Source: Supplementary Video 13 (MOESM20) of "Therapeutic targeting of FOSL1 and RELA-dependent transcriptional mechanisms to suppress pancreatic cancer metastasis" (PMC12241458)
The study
The authors study how an inflammatory signal (TNFα) and a growth factor signal (EGF) act on human pancreatic ductal adenocarcinoma cells, using sequencing, binding assays and automated tracking of single cells in culture.

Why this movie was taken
It is the vehicle (control) condition for the Panc1 cell line, with no added EGF or TNFα; a matching movie shows Panc1 cells given both. Single field, no panels. Bright grey-white objects on black are the imaged signal; the text available does not say which label was used. Coloured outlines and trailing lines appear to be overlays from the automated cell tracking software, marking detected objects and their paths; the colours seem only to tell objects apart. 145 frames. For the assay in AsPC-1 cells the paper states one image every 15 min over 48 h at ×10, but 145 frames do not fit both figures, so the timing here is uncertain. No clock or scale bar is visible.

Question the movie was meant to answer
How do Panc1 cells move, and how fast and how far, without added EGF or TNFα?

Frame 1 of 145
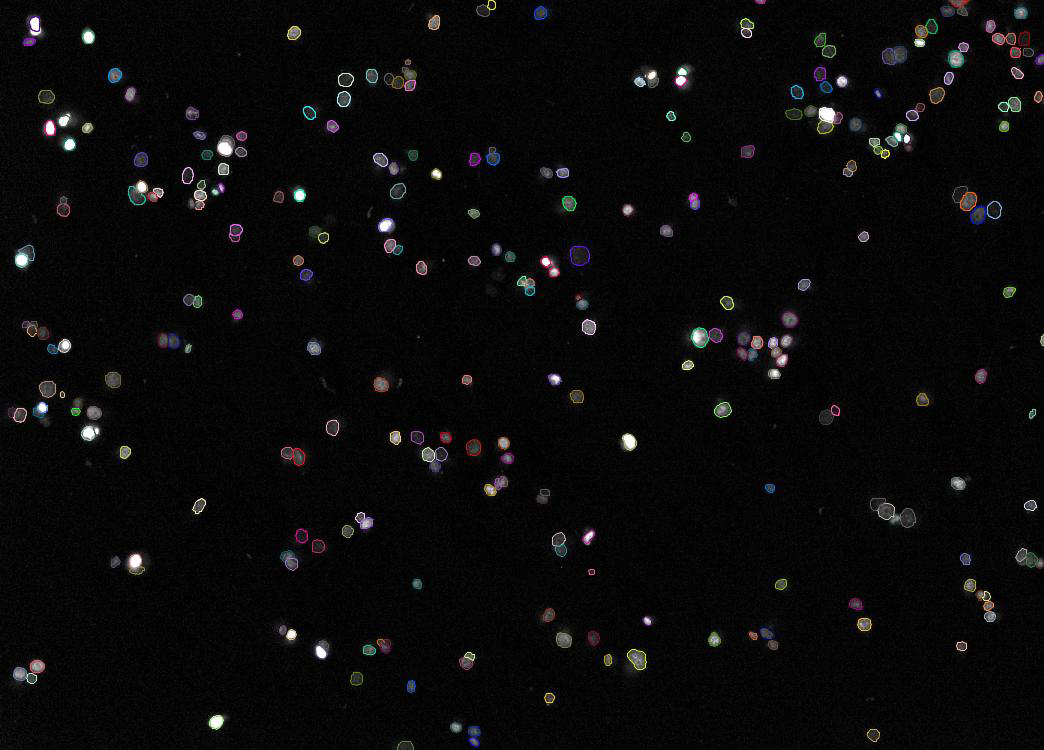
These are human Panc1 pancreatic cancer cells, a line known from other work to carry mutant KRAS and p53 and to have partly mesenchymal features. Such cells crawl by pushing out actin-rich protrusions, gripping the substrate through integrins and pulling the rear forward with myosin. EGF generally speeds this cycle through EGFR, ERK and PI3K, while TNFα acts largely through NF-κB and can alter adhesion and motility genes. Neither is added here, so the movie probes baseline motility, driven by whatever the mutant KRAS, the medium and the cells' own secreted factors sustain.

At the start the population is sparse, with single cells, touching pairs and small loose clusters separated by wide open ground, so most cells have room to move and only some are held by neighbours. The labelled bodies are compact, round to oval and lack visible protrusions. The label is probably nuclear, in which case the crawling edge would be invisible and touching pairs could be recent sisters or binucleate cells; freshly plated, rounded whole cells remain possible. Signal varies widely: the small, very bright bodies may be condensed mitotic or dying cells, or simply heavily labelled ones. No paths have accumulated, so motility cannot yet be judged.

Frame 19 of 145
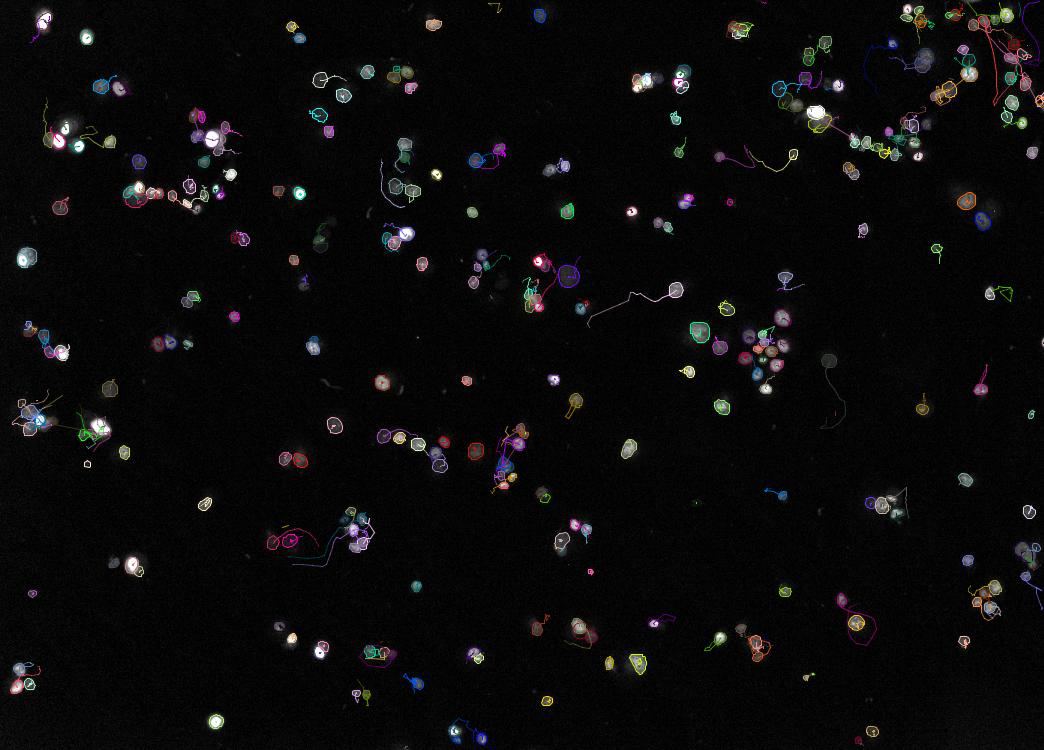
Without added EGF or TNFα, a minority of Panc1 cells crawl well, while most only jiggle in place. One isolated cell right of centre covers several body widths, quickly at first, then pauses before resuming, while its neighbours barely shift. That argues against drift or flow and suggests each cell's own cycles of polarisation and adhesion. At 15–20 min per frame, this interval would be about 4.5–6 h.

A touching pair left of the lower centre travels together along nearly the same path, turns, joins a small cluster by about frame 10, and then stays there. The pair is probably coupled sisters or one binucleate cell, and contact probably holds them once they arrive. Their smooth travel as compact bodies fits a nuclear label, with protrusions unseen.

Near the top, left of centre, one cell divides: its rounded body condenses to a small bright bar in frames 10–12, splits into two bright bodies at frame 13, and these swell and dim beside each other by frame 19. A bar that splits and then decondenses is what chromosomes do, so the label very probably marks chromatin. Long straight jumps in crowded areas are probably tracker identity swaps rather than fast cells.

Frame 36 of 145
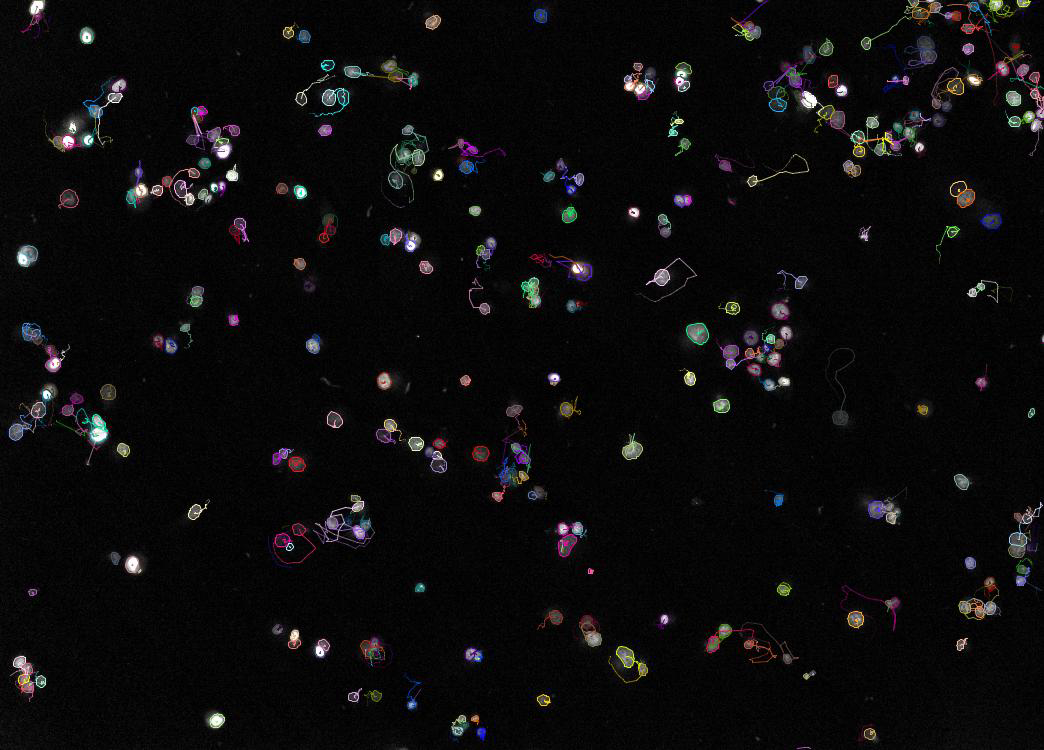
Baseline Panc1 movement now looks weakly persistent: the motile cells keep crawling but do not hold a direction. The isolated cell right of centre turns back around frames 25–30 and ends near ground it had already crossed, and a faint cell further right hooks round and retraces its route. Each has probably lost its leading edge and repolarised elsewhere, as expected without an external gradient. Net displacement therefore understates the distance crawled. Most isolated cells still barely shift.

The cluster left of lower centre holds its members only loosely: one body moves out beyond its edge by frame 22, turns back, condenses by frames 24–26 and splits into two small parallel bodies by about frame 27, probably a division at the cluster's margin.

Just above that cluster, one body of a pair becomes compact and bright by frame 24, then is replaced by two small adjacent bodies by frame 27. This is a second division in the same few frames, so proliferation continues without added EGF. The daughters stay together, which supports some close pairs being sisters.

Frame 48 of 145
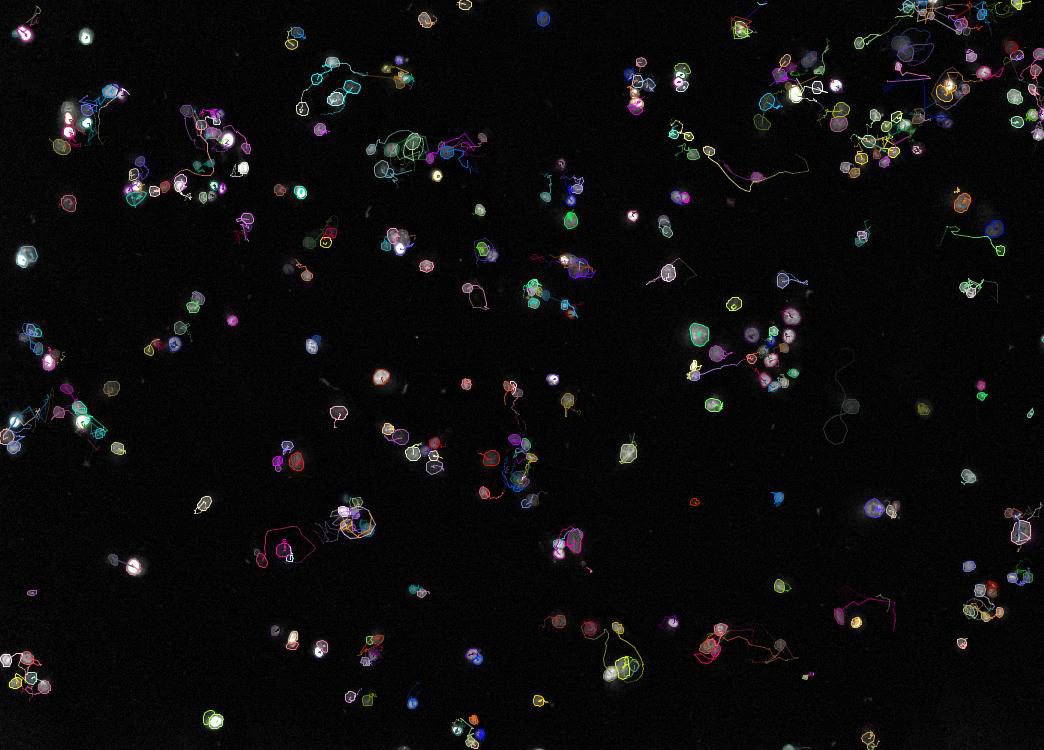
Without added EGF or TNFα, individual Panc1 cells are switching between crawling and resting, rather than splitting into fixed fast and slow types. The isolated cell right of centre, among the best movers earlier, now hardly shifts. A cell near the right edge reverses and crosses several body widths in the same 3–4 h. The faint cell between them curls through a loop and ends near its start. Leading edges probably form and collapse on their own, with no external cue to hold them.

Contact redirects movement without stopping it. In the left half, above the middle, a sharply focused body and a blurrier, brighter neighbour circle each other through about one full turn between frames 36 and 48, roughly 3–4 h per turn. Their different look argues against a tracker swap. In other cancer cells, touching pairs rotate like this when self-propulsion is combined with adhesion (PMC8491951), so these are probably adherent cells with offset fronts.

In the upper left, one body condenses and becomes two between frames 38 and 40, and another probably does so around frames 44–46, so division continues.

Several very bright, isolated bodies stay bright and still throughout, too long for ordinary mitosis; heavily labelled or dying cells fit better.

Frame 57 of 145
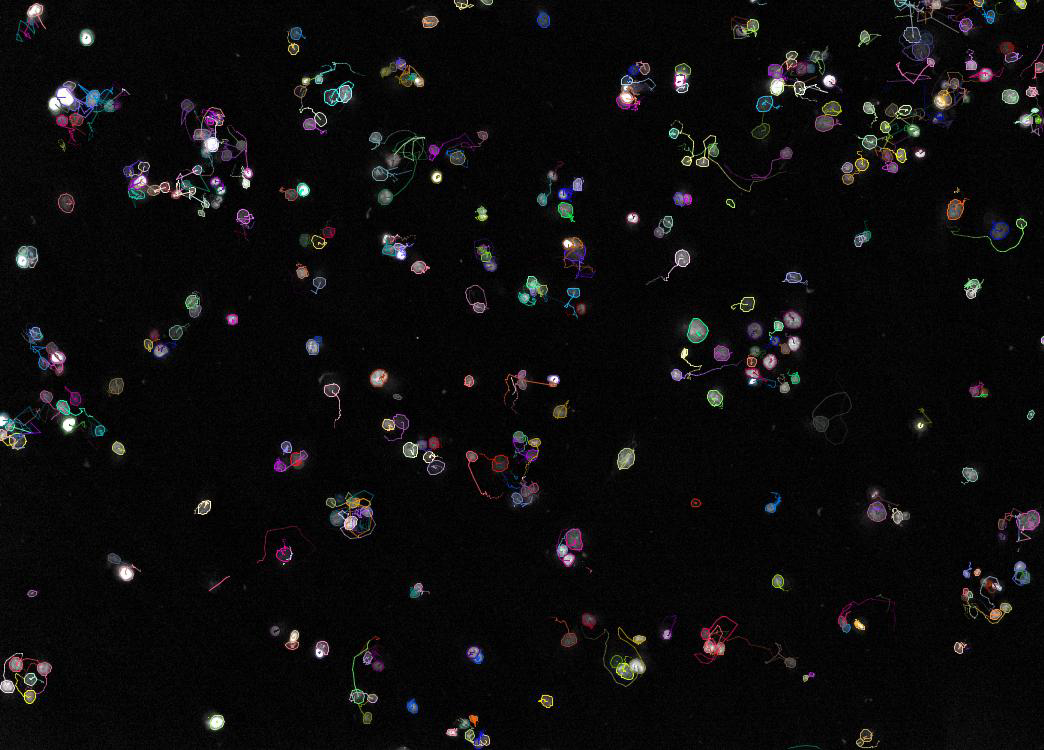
Baseline motility stays intermittent and lightly persistent over this 2–3 h, as isolated Panc1 cells restart as well as stop. A cell left of centre that had barely moved now travels about two body widths in a fairly straight line, while the faint looping cell leaves its previous resting place and crawls along a new arc. With no gradient added, these starts probably reflect spontaneous protrusions winning out for a while.

Contact again steers rather than stops cells: the two cells that had circled each other come apart after about frame 52, and elsewhere in the left half a faint cell slides beneath a brighter neighbour, from one side to the other, without merging or settling. In the upper-left cluster, very bright bodies also shift and regroup, so strong signal alone does not mark a dead cell.

Near the right side, a dim isolated cell becomes small and bright by frames 56–57, probably entering mitosis, although death would look similar until daughters appear. Above centre and to the left, one body condenses by frame 50 and splits into two bright bars at frame 51, which then round up side by side, a clear division.

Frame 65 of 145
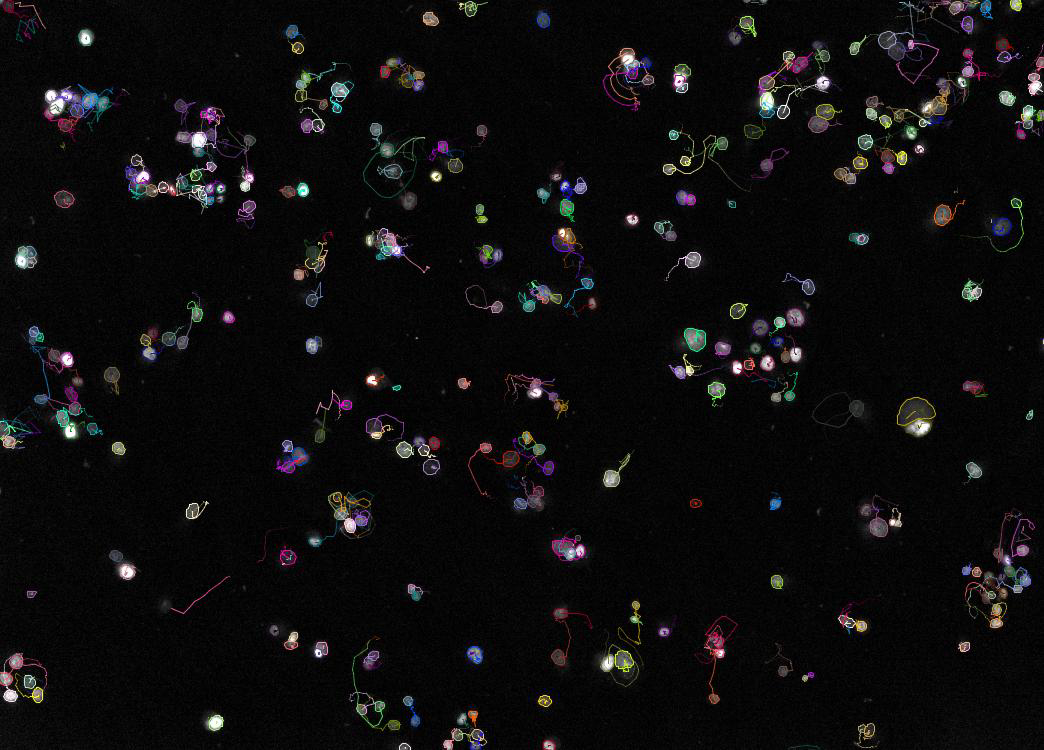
The isolated cell near the right side probably died rather than divided. Its body rounds and stays condensed for about seven frames (roughly 2 h), brightens abruptly at frame 62, and within a frame or two a broad, dim balloon several times wider than its neighbours swells beside it, with no paired daughters. The long condensed phase would fit death during an attempted mitosis, though primary apoptosis is not excluded. The balloon is probably a giant bleb pushed out where the cortex gave way, carrying some label leaked from the nucleus. A single event without added TNFα fits sporadic background death.

Surviving cells still make spontaneous runs. The faint looping cell keeps crawling about two body widths along a gentle curve toward the dying cell, though one approach cannot show attraction. In the lower left, a faint isolated cell covers roughly four body widths, nearly straight before bending, among the fastest runs so far. Left of centre, the cell that had just made a straight run stops, condenses to a bar in frames 58–59 and splits into two bodies by frames 60–61, so a crawling cell can leave migration for division within a frame or two. Most isolated neighbours barely move, so drift is unlikely and fast crawling remains a minority state.

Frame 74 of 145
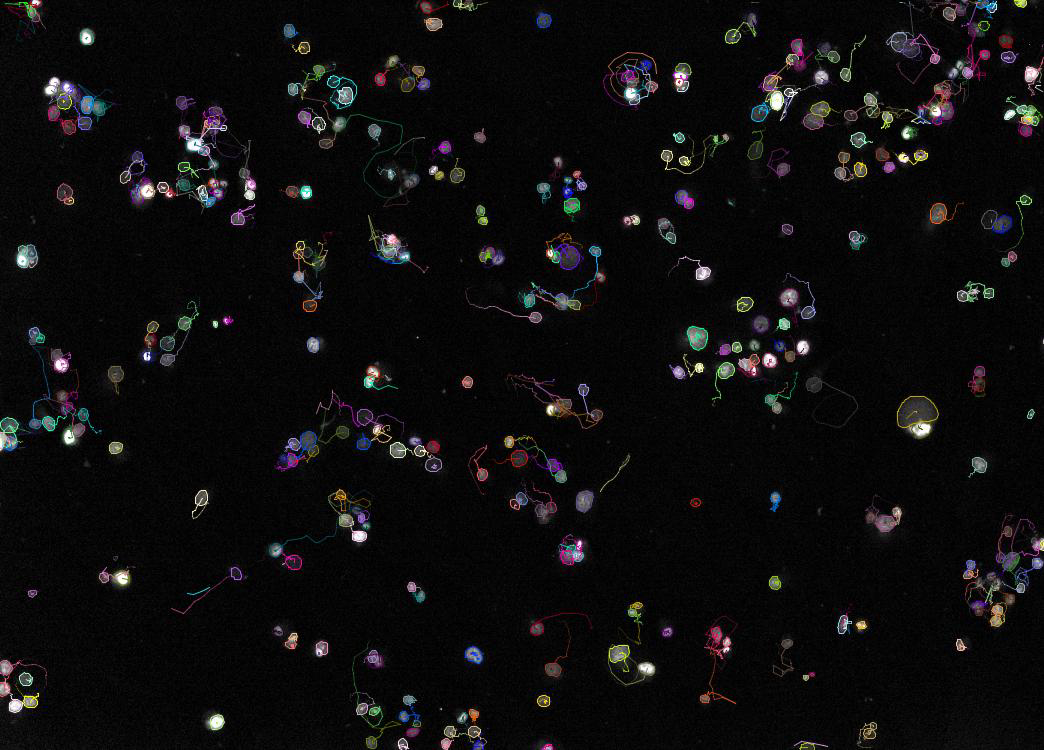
Panc1 motility stays active but directionally unstable, with cells now visibly cancelling their own runs. The fast, faint cell in the lower left reverses and retraces about four body widths; the tracker breaks its path, so its identity is inferred from place and timing. The faint looping cell also turns back from the dying cell and closes its circuit, giving no support for attraction. Their leading edges probably collapse and re-form elsewhere. Another cell below and left of centre crawls about three body widths and passes a neighbour, so contact again does not impose a stop.

Above right of centre, a compact isolated body that has been very bright and still since the start narrows to a bar at frame 66 and becomes two small adjacent bodies by frame 67. They remain paired through frame 74 as daughters, so division continues without added EGF and steady brightness does not mean a cell is dead.

The dying cell's balloon does not burst. It and the bright body together gain about a quarter in area, growing more slowly toward frame 74, and the dim signal inside does not fall. Its envelope therefore probably still retains large molecules, as a sealed giant bleb would.

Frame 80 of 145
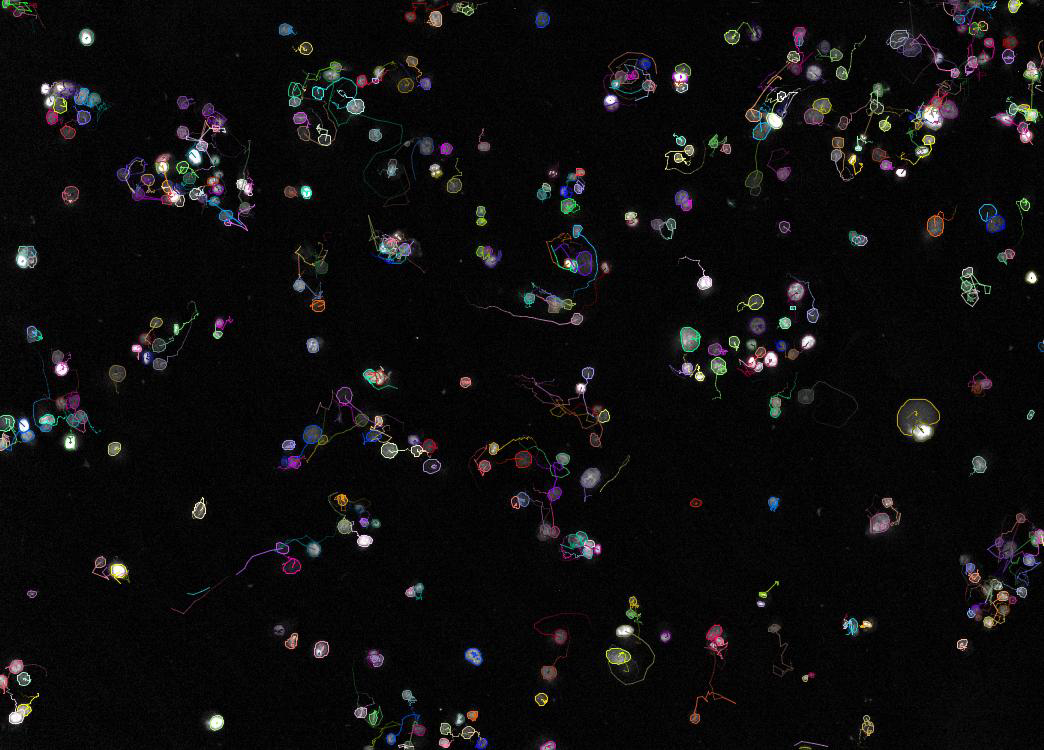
Baseline crawling continues, with both steady runs and reversals in the same 1.5–2 h. A cell near the centre extends an earlier straight path by about three body widths and reaches the edge of a small cluster, so some leading edges last for hours without added EGF. In the lower left, the fast cell keeps returning along its old route, while the neighbour ahead moves back the way it came. Following is possible, but coincidence cannot be excluded. The faint looping cell has nearly stopped.

Contact again allows sliding: below centre, a bright body circles more than a quarter turn around a larger, dimmer neighbour. It may be crawling along the neighbour's edge or, if loosely attached, being carried passively.

In the lower right half, one isolated body condenses at frame 79 and has split into two small adjacent bodies by frame 80, a division. The dying cell's balloon keeps its size and dim signal, supporting a sealed bleb rather than continuing rupture.

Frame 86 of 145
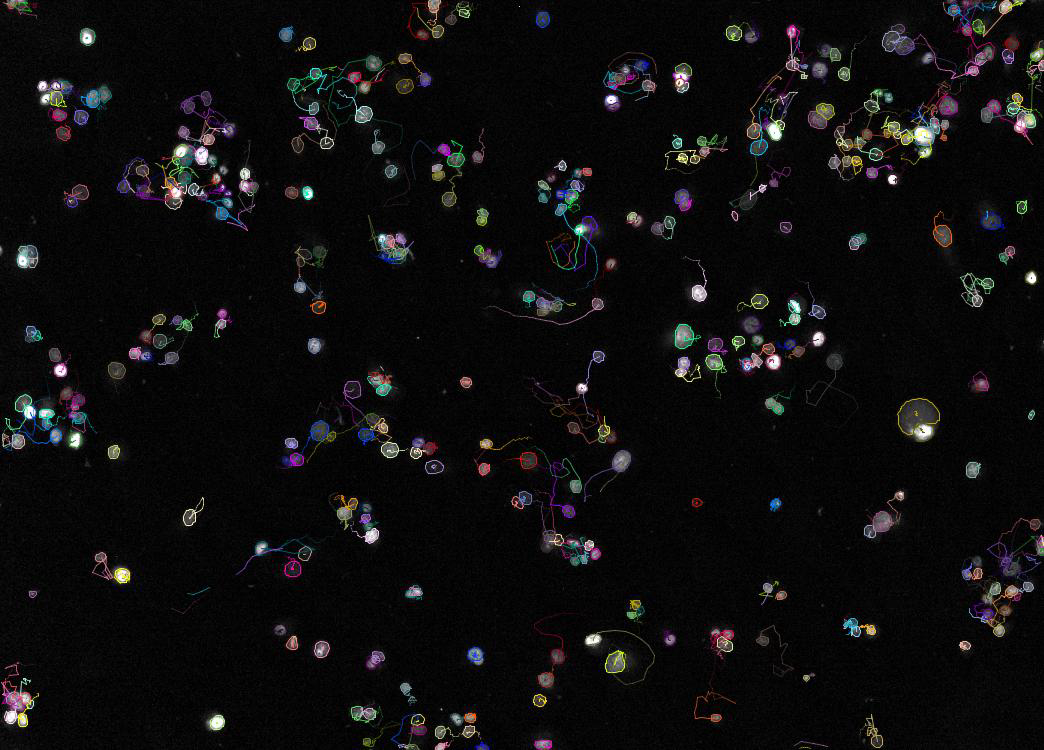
Baseline crawling again combines restarts, long runs and passing contacts. The faint looping cell leaves its rest and moves about two body widths toward the cluster above it, so its stop was another pause. The cell that reached a small cluster near the centre keeps crawling, curving past its edge, so its leading edge probably survived the contact.

In the lower left, a brighter and a fainter cell appear to pass each other in opposite directions. Their unequal brightness argues against a label swap, and their opposed paths weaken the idea of following.

Below centre, the bright body continues around its larger neighbour. Above centre, a small bright body travels upward with a large dim one, so passive carriage is plausible in at least some such pairs.

In the lower right half, the two daughters that appeared by frame 80 swell and separate slightly. In the right-of-centre cluster, one large nucleus condenses at frame 81 and from frame 82 to 86 forms a bright bar inside a dim rounded cell. That is the look of a metaphase plate seen edge-on, so mitosis is favoured over death, though no daughters have appeared. The dying cell's balloon is unchanged.

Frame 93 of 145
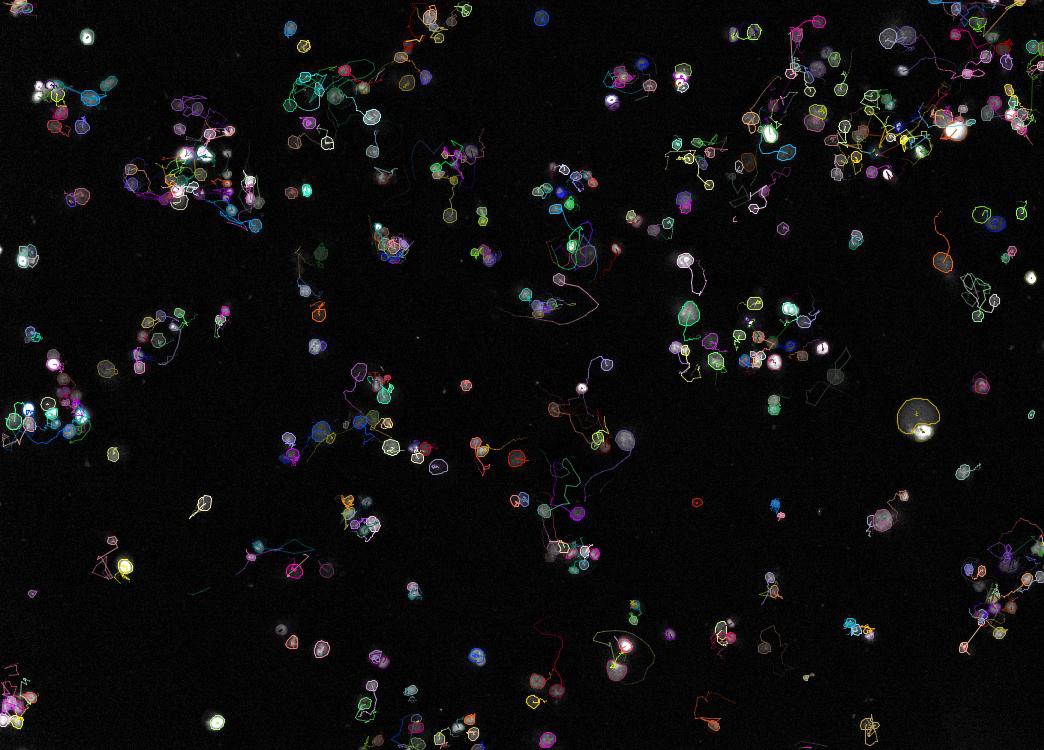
Baseline crawling remains active, but leading edges still fail and re-form in new places. Near the centre, the cell that had curved past a small cluster bends back about two body widths, so it kept crawling without holding its heading. A very bright cell above the right-of-centre cluster also makes a U-turn and travels steadily back up before slowing. The faint looping cell mostly rests, then begins to move back.

In the upper right, a large dim cell moves up about two body widths, and its labelled body is stretched during part of the run, so traction or squeezing by the cytoskeleton may be deforming the nucleus. A neighbour meanwhile moves sideways, which argues against drift.

Below centre, the bright circling body stops orbiting and splits into two bright bodies at about frame 90. It was therefore a living cell heading into mitosis rather than inert cargo, and its daughters come to lie beside the larger neighbour.

In the right-of-centre cluster, the cell with the bright bar rounds back into a single body by about frame 90 with no visible daughters; the plate may have turned face-on, or the cell may have left mitosis without dividing. Nearby, a large dim nucleus collapses at frame 93 into a small three-armed bright figure, which suggests chromosomes gathered on a spindle with three poles, although fragmentation is still possible. The dying cell's balloon persists.

